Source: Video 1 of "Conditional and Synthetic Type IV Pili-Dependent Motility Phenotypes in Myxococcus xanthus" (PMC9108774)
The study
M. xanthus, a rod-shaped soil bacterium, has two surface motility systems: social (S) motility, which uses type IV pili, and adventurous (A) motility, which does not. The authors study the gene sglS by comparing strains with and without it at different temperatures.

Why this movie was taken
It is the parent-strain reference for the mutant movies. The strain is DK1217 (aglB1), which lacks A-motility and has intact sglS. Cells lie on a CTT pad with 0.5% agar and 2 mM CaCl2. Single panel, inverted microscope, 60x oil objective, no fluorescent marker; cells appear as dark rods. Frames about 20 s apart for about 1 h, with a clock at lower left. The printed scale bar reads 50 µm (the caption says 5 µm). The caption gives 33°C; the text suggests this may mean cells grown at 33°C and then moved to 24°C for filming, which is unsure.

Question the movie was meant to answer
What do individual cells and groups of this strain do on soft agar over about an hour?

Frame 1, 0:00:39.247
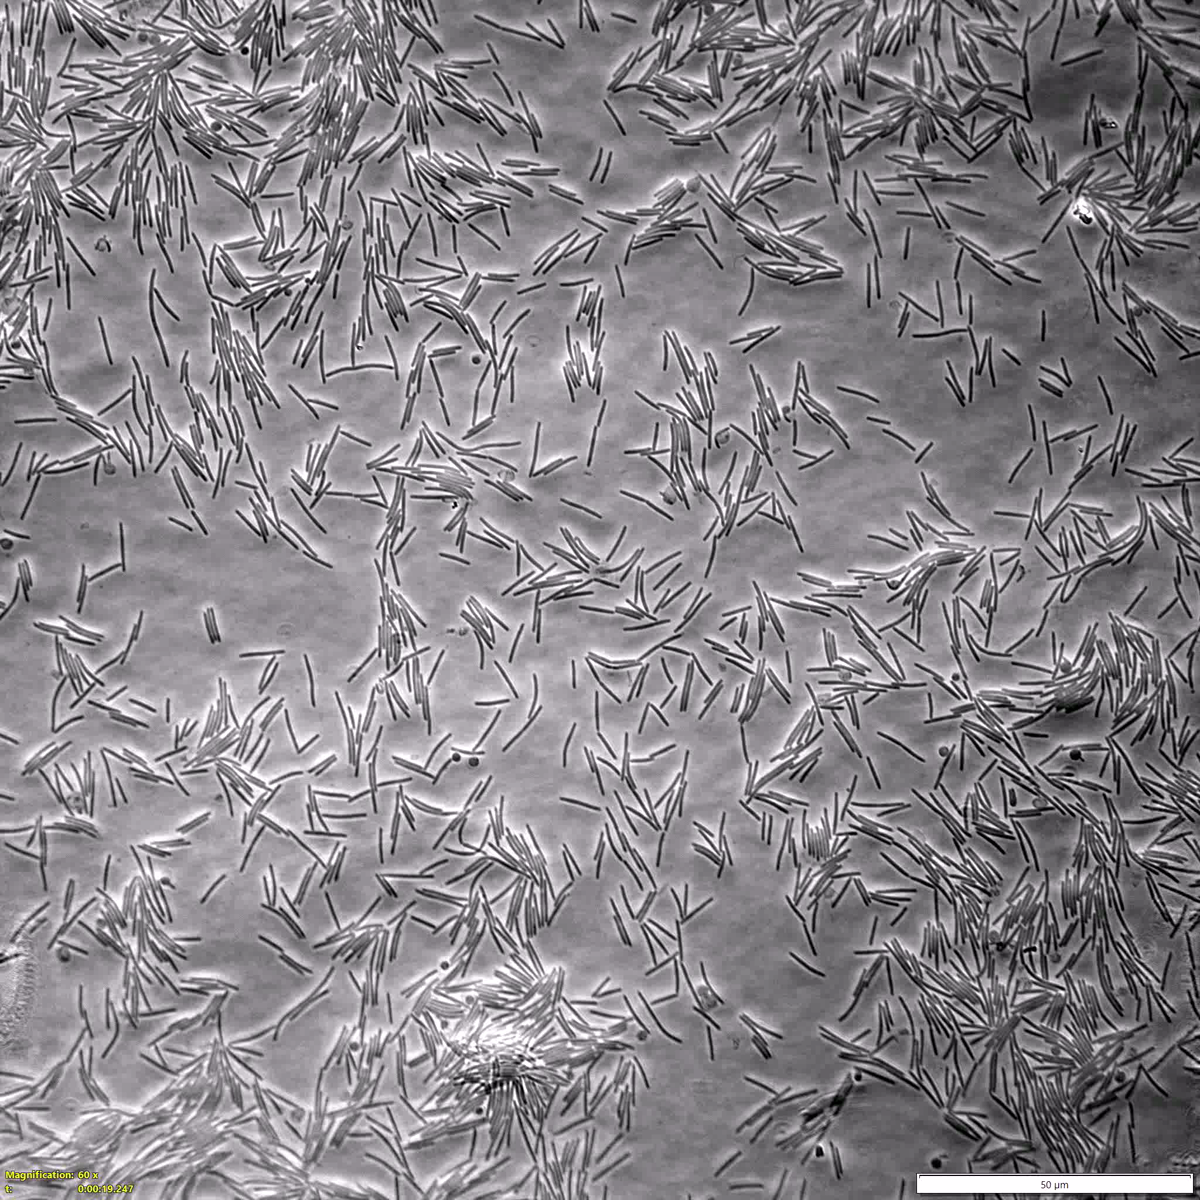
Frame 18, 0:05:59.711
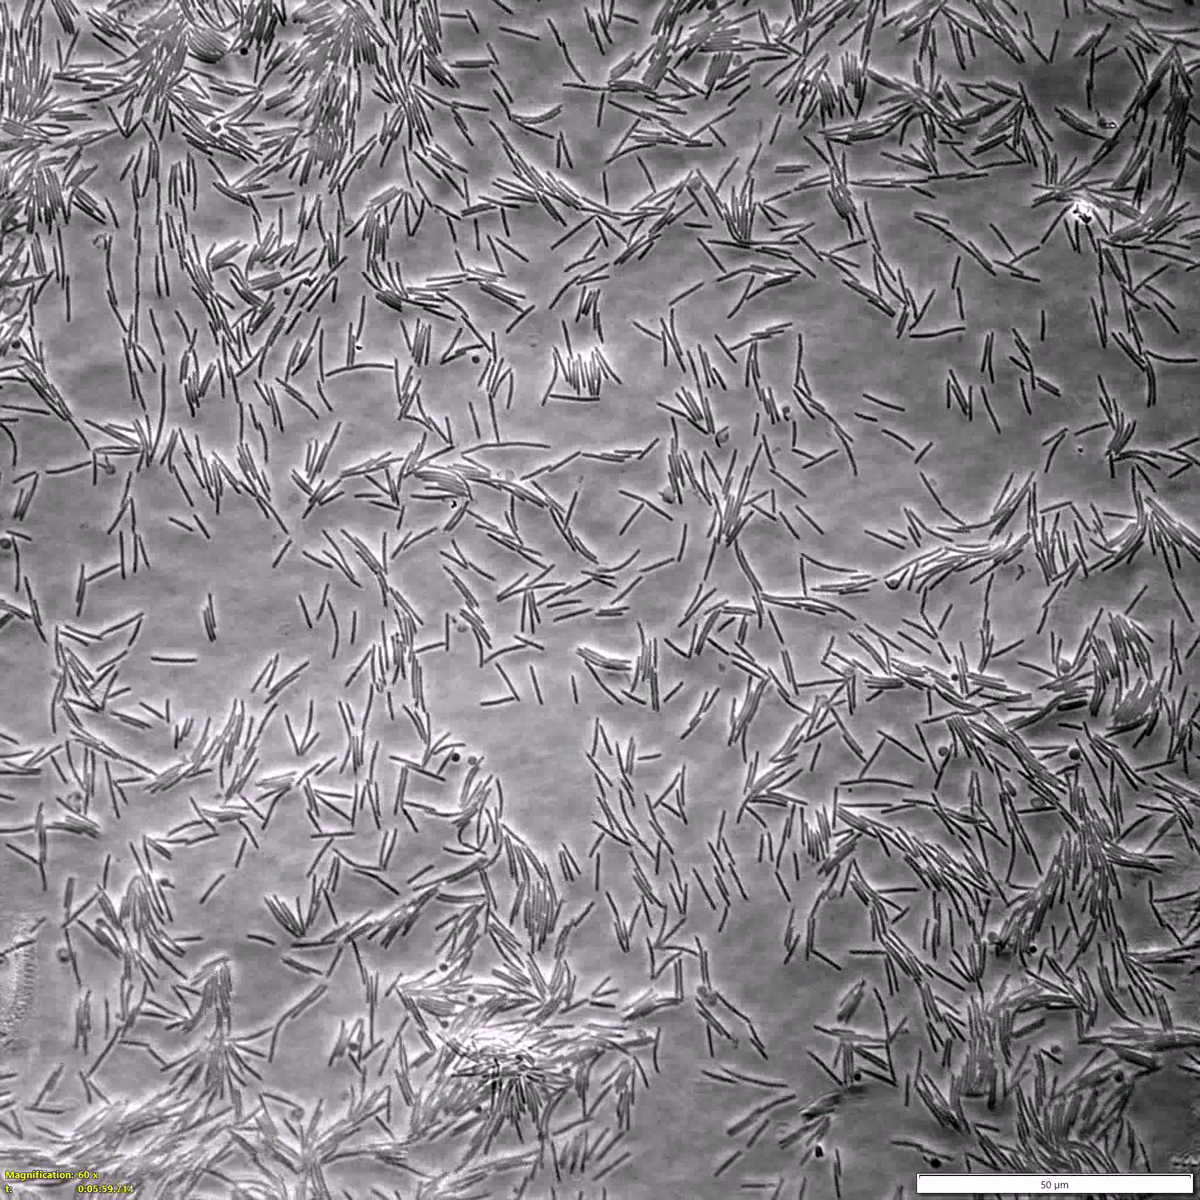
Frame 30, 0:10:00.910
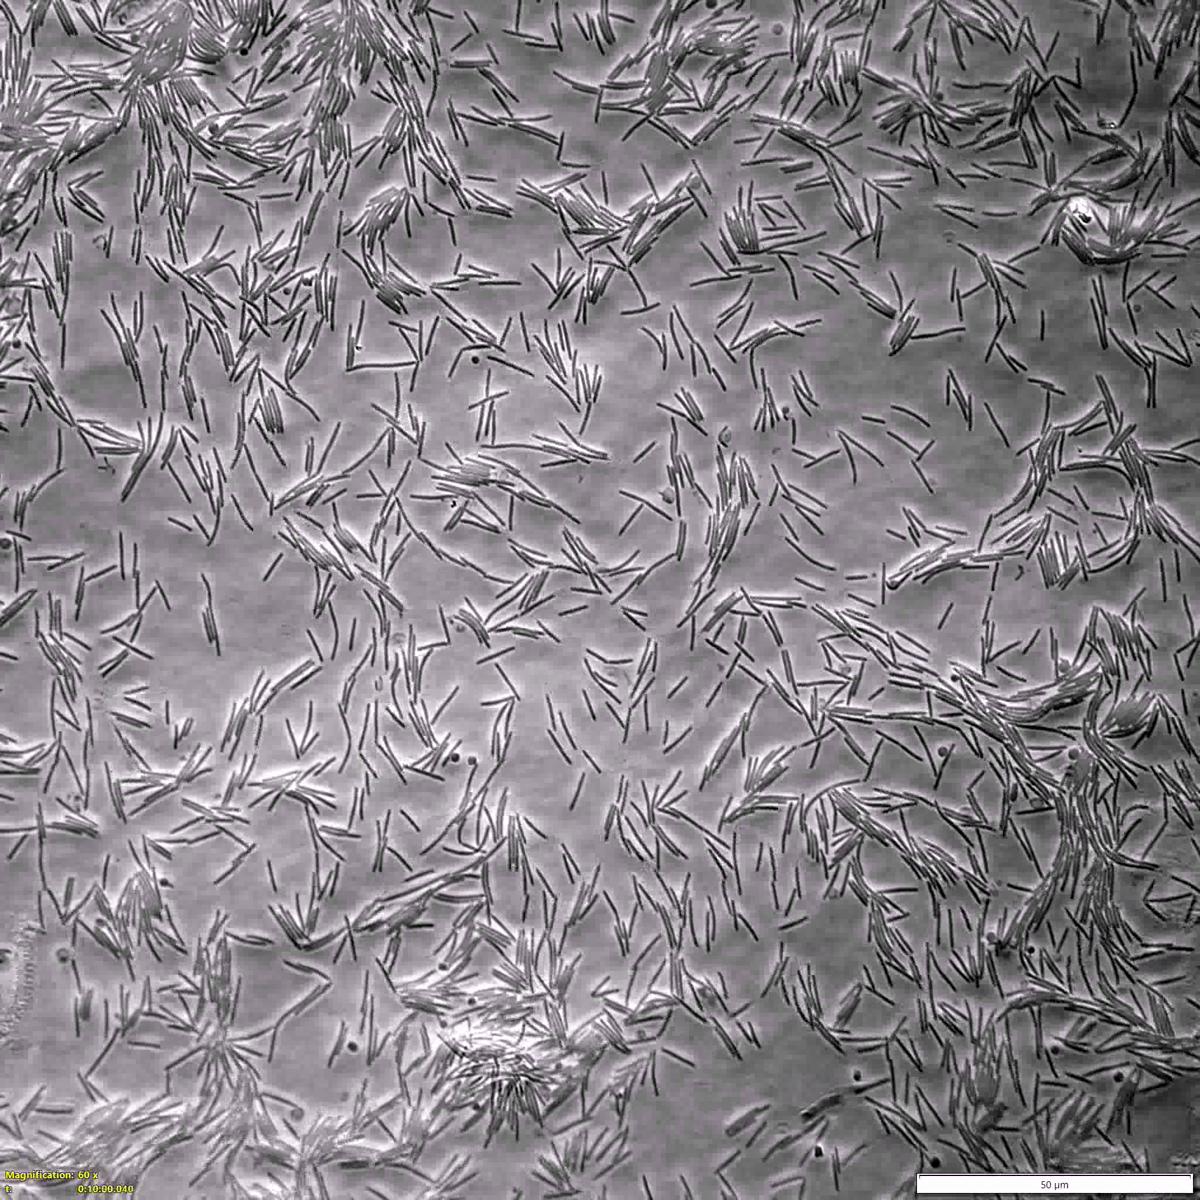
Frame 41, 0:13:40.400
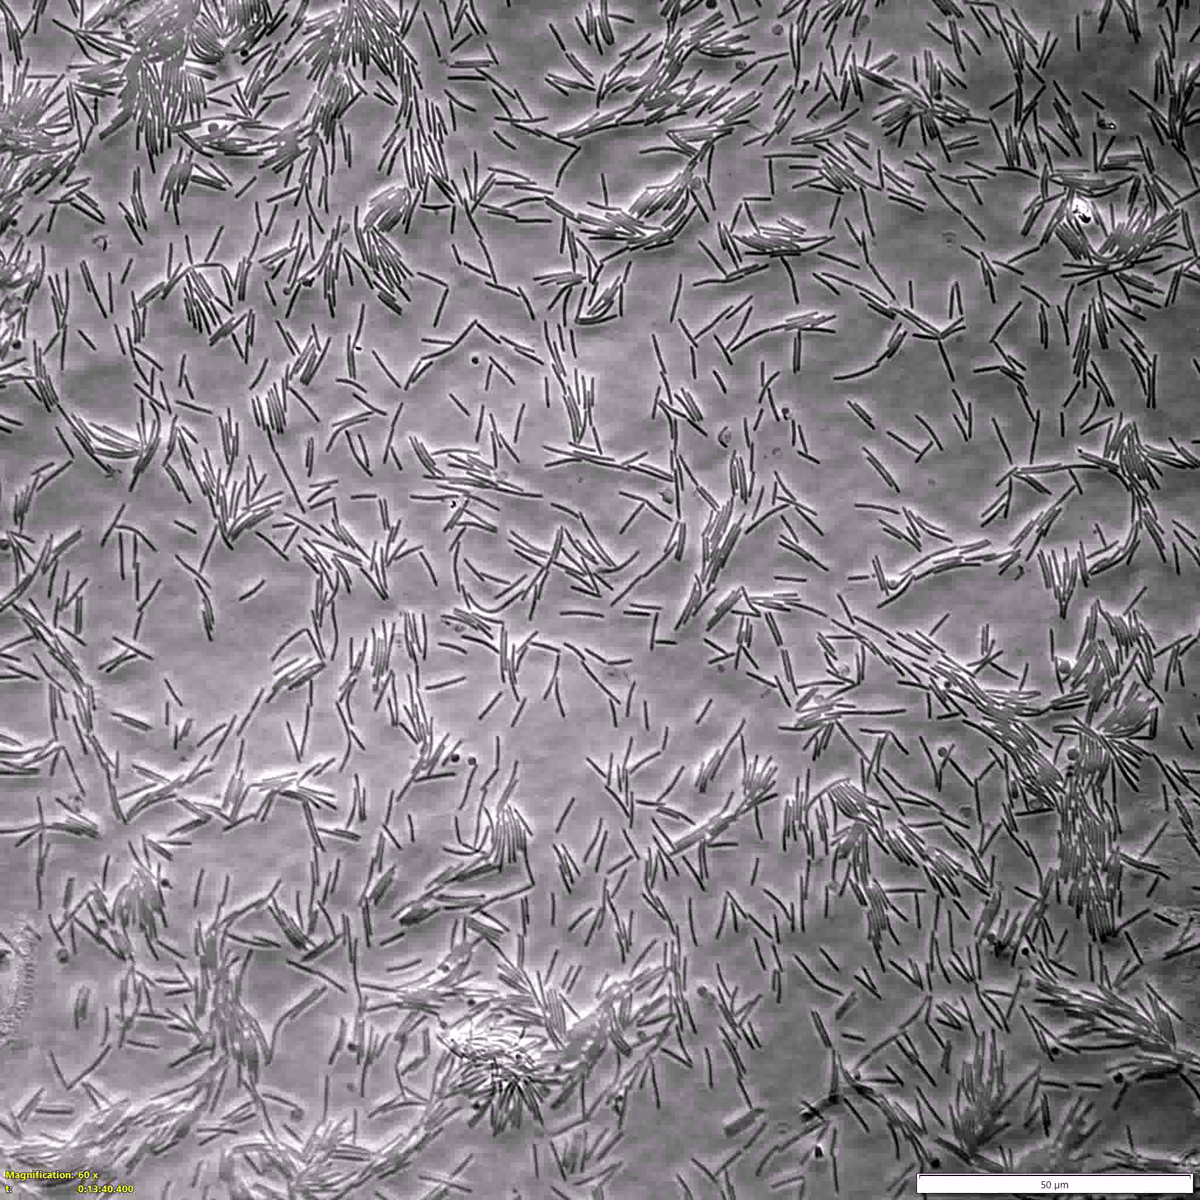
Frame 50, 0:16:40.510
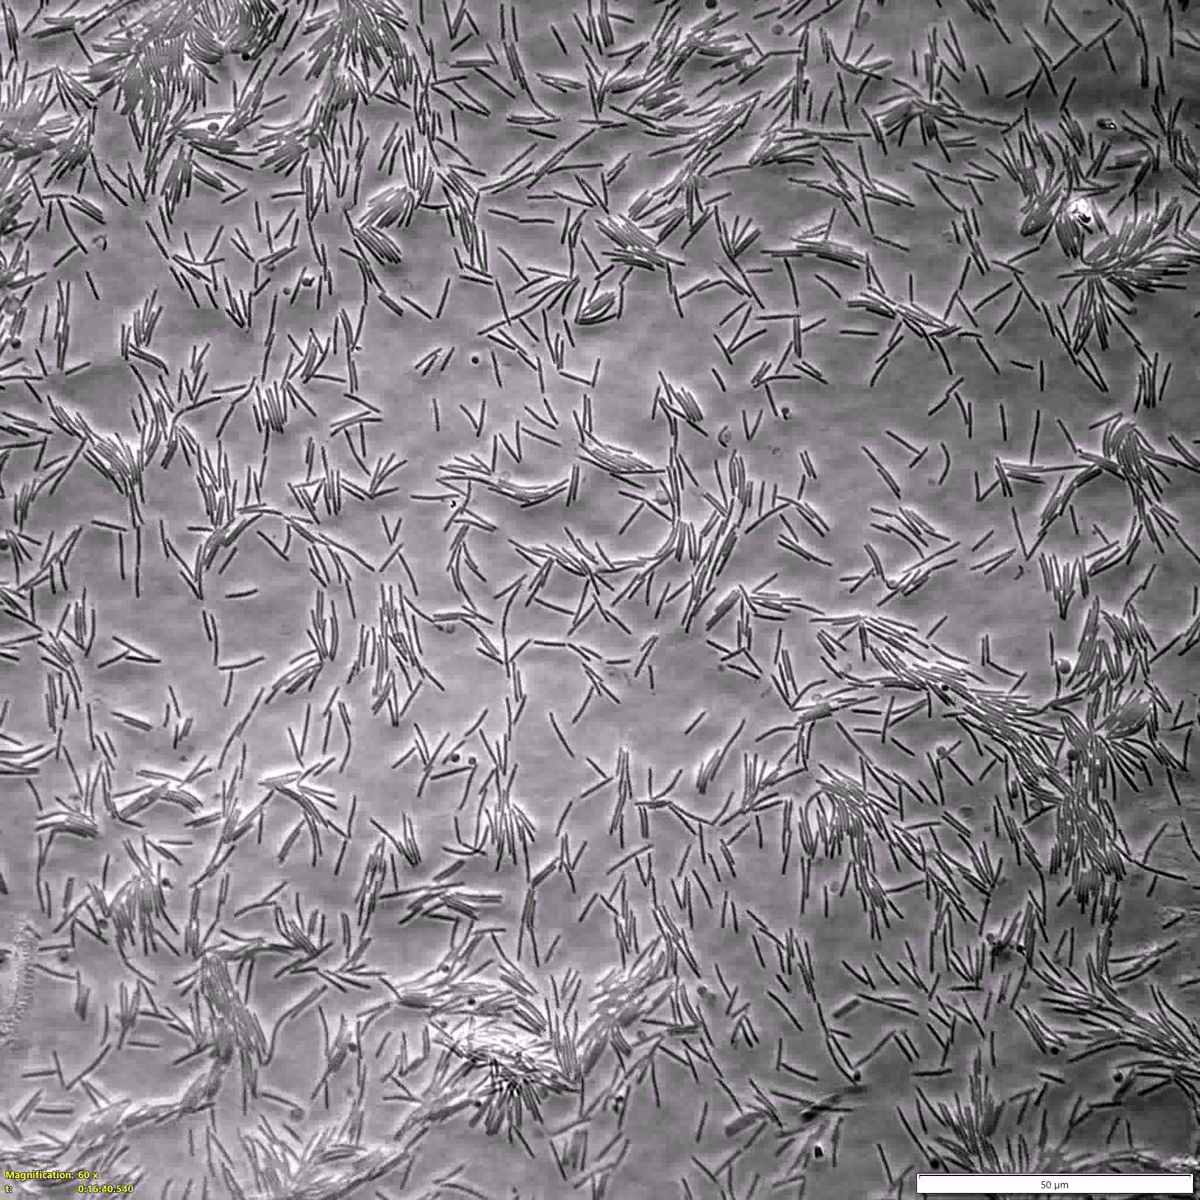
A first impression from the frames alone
The parent cells roughly double their activity over the hour with no gain in covered area. Seen: by the measurements in the notes, about two thirds of resolved rods keep their place for a minute at the start, about four in ten by 0:24 and three in ten at the end. The quickening occurs in every region, while the total area covered by cells hardly changes. Growth or crowding is therefore a poor explanation. Inference: candidates are recovery of type IV pilus function after mounting, build-up of shared exopolysaccharide, change in pad wetness, or a temperature shift (cells possibly grown at 33°C and filmed at 24°C). This matters for the sglS comparison because the reference strain is not at steady state: a mutant filmed at a different time after mounting could look better or worse for that reason alone.

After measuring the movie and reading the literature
Bacteria start moving gradually in one reference movie
In one reference movie of soil bacteria that crawl by pulling on hair-like pili, the share of clearly visible cells that shift within a minute rose from about three in ten to two in three over an hour, for a reason that the available movies cannot identify.

The cause is untested: there is no replicate field, no logged temperature, no stated delay before filming and no image of exopolysaccharide. What is seen is narrower and firm.

Myxococcus cells without the adventurous motor crawl by casting out pili and hauling themselves in. In this one parent field, 29% of about 4,190 rod-observations had moved after 60 s in the first 15 frames, and 67% of about 5,770 in frames 166-180. The first reader's numbers were right. Staying rods fell in all 9 regions and at all 5 lags, and also in absolute number, so newly resolved rods alone cannot explain it. Covered area was flat at 0.13 and focus did not follow activity. Two nearly immobile mutants gave a flat 0.95-0.99 on the same code. Tightly packed rods and true speeds were not measured.

The rise does not generalise. None of five other movies shows one of this size. The parent at 24°C starts at 0.78, peaks at 0.87 and ends at 0.82; the sglS mutant at 24°C is near ceiling; the sglT mutant had room to rise, went from 0.49 to 0.56, and ended at 0.44.

A start-up lag after transfer to the pad remains the likeliest reading, at about 63% over all its possible causes. The text describes the parent in its first hour after 33 to 24°C, though the caption says 33°C. Ground crossed earlier predicts movement so well that time adds nothing here. But movers create crossed ground; in the sglT movie crossed ground more than doubled with no gain; and the dense areas, where shared exopolysaccharide should be richest, gained least. Rods on uncrossed ground did not quicken at all, which sits poorly with a field-wide cause such as temperature, unless, as is likely, they are a remnant of stuck cells. Freeing of long-stuck rods contributes little: their leaving rate rose only from 0.17 to 0.24.

For the paper the warning is small. At the condition of Videos 1 and 2 the mutant moves 1-5% per minute, below the parent at any time, so the main contrast stands. Finer comparisons could depend on the time window.

The paper neither states nor plots this time course; Figures 2, 4 and S1 show hour-scale flares and averaged reversals. The nearest opened work attributes a lag in colony expansion, including DK1217 data, to exopolysaccharide build-up (PMC4928896); another proposes that moving cells modify fresh surface (PMC3016331). What is left as new is one single-rod time course of a known kind of lag.

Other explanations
1. Artefact of focus, drift, segmentation: 3%; immobile controls flat, chance floor 0.01. 2. Growth or crowding: 3%; area flat, and density has a negative weight (-0.19) on moving. 3. Conditioned ground (18%, within the lag). For: at over 80% visited ground, moving is 0.53, 0.64, 0.63, 0.68, 0.67, 0.68 through the film and the time coefficient is -0.07 against 0.68 for visited. Against: movers make visited ground themselves; in Video 7 visited ground rose 0.35 to 0.79 with no gain and moving within the top bin fell 0.74 to 0.53; dense areas, expected to be richest in EPS, gained least. 4. Temperature shift (22%, within the lag). For: the parent grown and kept at 24°C starts at 0.78. Against: one film each, caption conflict, and rods on unvisited ground did not quicken. 5. Pad drying (15%, within the lag): no direct data; same objection. 6. Freeing of long-stuck rods alone: 10%; leaving hazard after 3 min of sitting rises only 0.17 to 0.24, while for other rods it rises 0.48 to 0.72. 7. A local accident of this field, or changed mix of resolved rods: 12%; weakened because staying rods fall in absolute number. 8. Other: 9%.

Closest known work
Nearest: PMC4928896 (opened, passages): S-motile colonies, with data including DK1217, show a lag attributed to EPS build-up and then constant expansion. Same: a start-up lag of pilus motility. Differs: colony radius over hours to days, lag shorter at high density; here single rods within an hour, and denser areas gained less. PMC3016331 (opened, passages): proposes that moving cells shed EPS onto virgin surface and so help others, and notes inhibited S motility of isolated EPS+ cells was overcome after incubation. Differs: methylcellulose on plastic or glass. PMC9108774 (source, opened): colony flare recovery after 33 to 24°C. PMC4881031 and PMC4731782: search abstracts only, not opened. Troselj et al. 2020 (SglT): cited through the source, not opened. Left as new: only the within-hour, single-rod time course in one field.

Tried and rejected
Raw frame differences: inflated by a +/-0.5 px alternating wobble at about frames 55-81. Speed from single-frame links: too few links. Strict first segmentation: too few rods, loosened. Two runs returned nothing and were rerun. Visited-ground regression: confounded, and the same association appears in Video 7 without a rise. Four of ten searches used, so absence in print is not exhaustive. Not run: tests of temperature, delay, drying or EPS, which these files cannot supply.

